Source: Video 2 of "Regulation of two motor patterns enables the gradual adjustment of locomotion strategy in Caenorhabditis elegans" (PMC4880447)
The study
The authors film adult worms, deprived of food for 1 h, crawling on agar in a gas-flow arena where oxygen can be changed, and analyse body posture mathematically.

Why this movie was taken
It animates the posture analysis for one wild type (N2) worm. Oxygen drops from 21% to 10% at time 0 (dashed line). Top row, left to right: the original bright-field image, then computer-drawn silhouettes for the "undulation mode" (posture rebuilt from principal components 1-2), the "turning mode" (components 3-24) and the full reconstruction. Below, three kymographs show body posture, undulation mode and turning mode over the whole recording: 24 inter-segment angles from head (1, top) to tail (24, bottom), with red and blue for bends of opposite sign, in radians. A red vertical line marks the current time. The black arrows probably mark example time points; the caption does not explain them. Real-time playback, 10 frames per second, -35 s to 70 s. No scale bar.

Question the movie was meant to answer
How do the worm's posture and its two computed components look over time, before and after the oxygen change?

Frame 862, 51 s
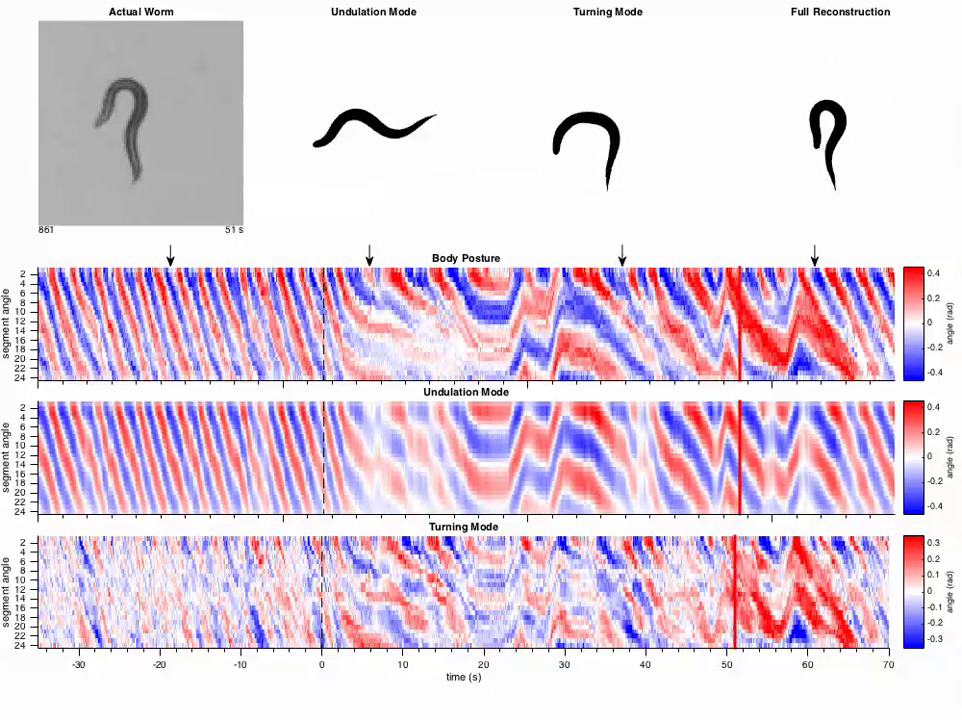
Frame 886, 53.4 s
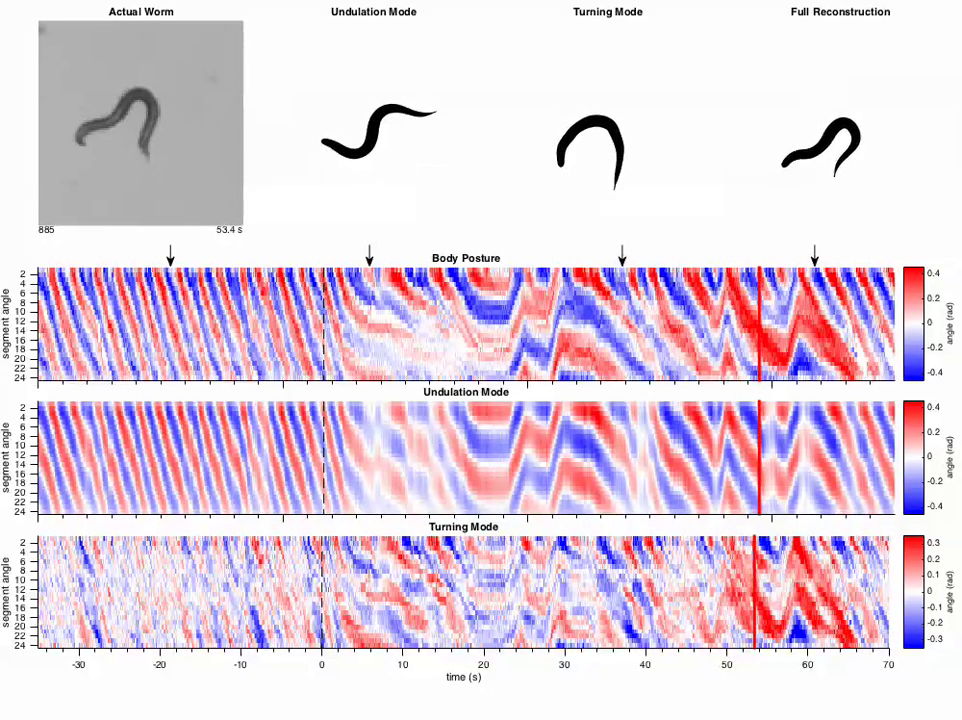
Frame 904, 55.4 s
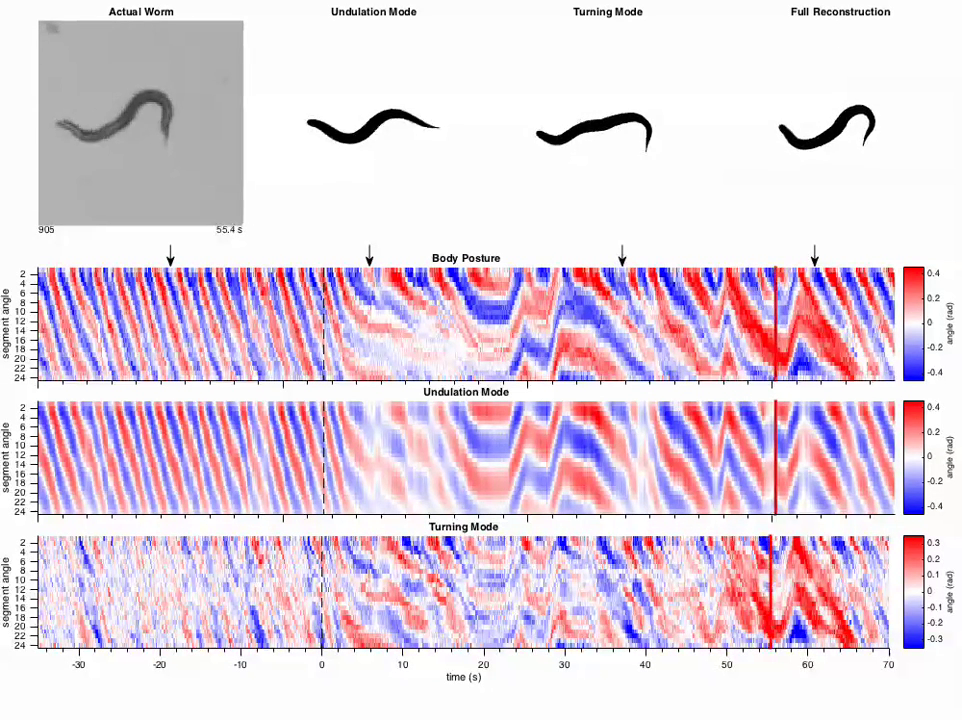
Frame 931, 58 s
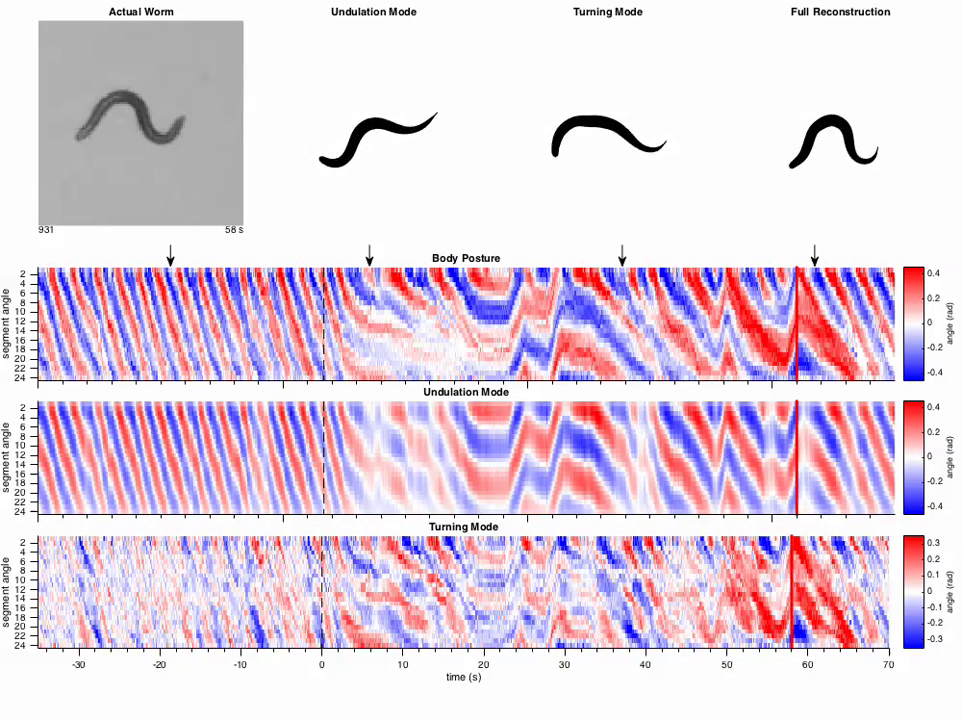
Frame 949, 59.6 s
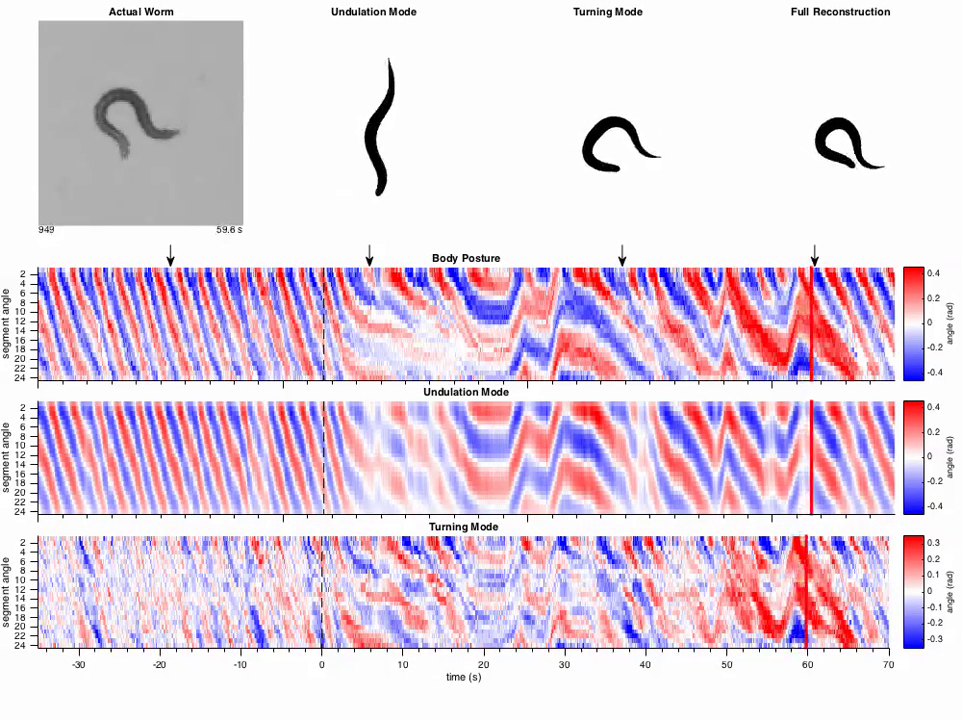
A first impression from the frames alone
One deep fold seems to be shuttled back and reused in the second deep turn. Seen: the fold made at about 51 s moves to the rear quarter, stalls, is carried forward to about midbody by a short reversal, joins a fresh head curl of the same sign, then travels rearward again and leaves at the tail. The kymographs show one connected band that goes down, up and down, so a bend lasts about 14 s across two changes of wave direction. Inference: the two deep turns are not independent commands. The body keeps bend sign and depth in its posture, probably through stretch feedback and muscle tone, and a reversal that begins before the fold has left can reload it into the front body. This would bias the next turn to the same side without a new ventral command, which competes with the SMD/RIV account in the notes.

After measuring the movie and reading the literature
Backing worm re-threads its own sharp bend
When this worm briefly backs up, a deep bend slides forward along its body because the body slips back through the same curve on the agar, and a new head bend on the same side then joins it; whether the old bend causes the new one is untested.

What cannot be settled comes first. The proposed cause, that posture memory reloads the second turn, needs known dorsal and ventral sides, neural recordings or proprioception mutants, and none is available. The test that could be run did not support it: second deep turns were on the same side in 3 of 5 cases with the old bend still in the body and 3 of 4 with it gone. These numbers are too small to exclude a bias.

The event itself is real, once. My tracking agrees with the paper's kymograph. The fold of 50-51 s moves back to about segment 18.6, a reversal near 57-58.5 s brings it forward to segment 11-12, and a new head bend of the same sign appears at 58.2 s. Two corrections matter. The fold of 50-51 s was itself carried to the head by an earlier reversal. Old and new bends are separate peaks until 59.8 s, and the one that leaves the tail is probably the newer. One bend lasting 14 s is therefore unlikely.

Dust specks explain the shuttling in this event: the apex moved 5 px on the agar but 42 px along the body. The worm threads back through its own curve. In 36 of 36 tracked reversals in this worm and Video 1's nine, the bend went head-ward; since reversals were detected by head-ward waves, that is partly by definition. The independent result is that 25 bends survived to the reversal's end, their depth about unchanged.

Does the carried bend predict the next turn? Overall no: 15 of 25. When it reached the head, yes: 10 of 12, and all 6 deep turns. That favours the reader, but the measure includes the carried bend, and the head's sign also predicted the next bend in 8 of 8 long reversals that had largely cleared old bends. Wave continuity is enough. Deep turns followed 6 of 7 long and 12 of 29 short reversals, a difference not significant at that cut (p 0.088); it shows only that an old bend is not needed. An overlap measure failed to show transport and is reported as a failure.

The paper plots this kymograph with reversals marked (Figs 1G, 2C). Its Figs 3-4 and two supplements do not address the point. Retracing followed by veering is in PMC3391229; superposed turn pulses are in PMC5030097 and SMD-dependent post-reversal turns in PMC7014571. What is left as new is one untested example of two same-sign bends meeting.

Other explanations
1. Posture memory reloads the turn and biases its side (about 10%). For: same sign and fusion in the one event; 10 of 12 and 6 of 6 when the kept bend touches the head; about 2.3 of 4.0-4.7 rad was already present. Against: 3 of 5 same side with bend kept, 3 of 4 with it lost; 15 of 25 overall; 5 of 13 when it does not touch the head. Deep turns also follow body-clearing reversals: 5 of 5 of at least 24 segments, two of them in worm 1 of Video 1, 72 s apart and of the same sign (an opposite-sign marginal turn lies between them). Kept bends were followed by a deep turn in 11 of 25.

2. Passive hold in the groove: a part of the best explanation that cannot be separated from motor-neuron propagation. For: fixed apex, one event. Not tested elsewhere.

3. Kymograph, head-tail or PCA artefact (under 3%). Against: worm visible and uncoiled throughout; independent tracking agrees. The panel's colour clips at about 0.45 rad. The reading that two bends stay separate after 60.2 s does rest on the PCA residual.

4. Specific to 10% oxygen (under 3%). Against: bends are also carried before the drop in Video 1 (worms 0, 1, 2, 5, 6).

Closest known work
Nearest: PMC3391229 (opened, searched passages): on reversing, C. elegans 'often retraces part of its track, and then abruptly veers from the previous path', citing Zhao et al. 2003 (not opened); no-slip crawling, curvature waves made at the head. Same: the carrying and the veer. Left as new: only this one example of a deep fold meeting a fresh same-sign head bend, with its cause untested.

PMC2276863 (opened, passages): one body-wave phase runs forward and backward; transitions favour particular phases, so posture does matter at the switch. Differs: no fold tracked.

PMC5030097 (opened, passages): deep turns are body wave plus head-curvature pulse, ventrally biased; omega and delta turns independent. Differs: does not test a second turn made while the first bend remains.

PMC7014571 (opened, passages): SMD peaks at reverse-to-forward transitions scale with turn amplitude; silencing removes large post-reversal turns; proprioception suggested to entrain SMD, which leaves room for a posture effect. Differs: no leftover bend examined.

PMC5780044 (opened, passages): kymographs of oppositely travelling bends in forward and backward movement. Differs: circuit study.

PMC11057871 (opened, passages): simulates forward-backward-turn kymographs. Differs: no reuse of bends.

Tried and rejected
Posture-overlap correlation across reversals against random frames did not discriminate: median 0.73 against 0.69 null, above null in 43%, and 0.08 for the key event against 0.54 null. It goes against clean transport as measured; I think it fails because the overlap is short and the wave periodic, but I did not fix it, so transport rests on bend following and on lab-frame registration of one event.

Head sign at reversal end matched the next peak in 37 of 49 events; continuity would give this, so it is not evidence for memory.

Apex tracking jumped between old and new peaks from 59.6 s, so apex motion after 58.6 s is unused; the program's figure for 58.6-61.0 s was 17 px.

Head-tail flips after coils in Video 1 worms 0, 3, 5, 7 and 8 were corrected by eye. Ambiguous stretches of worms 3, 5 and 7 were dropped by eye from the event list (49 detected, 36 kept). The deep-turn threshold (each worm's own 95th percentile before the drop) and the 17-segment cut are mine, the cut chosen after seeing the data. A check used 35 events; checks added worm 8 at 71.8 s. In my first draft I leaned on 6 of 7 against 12 of 29 without a test; tested, it is p 0.088.

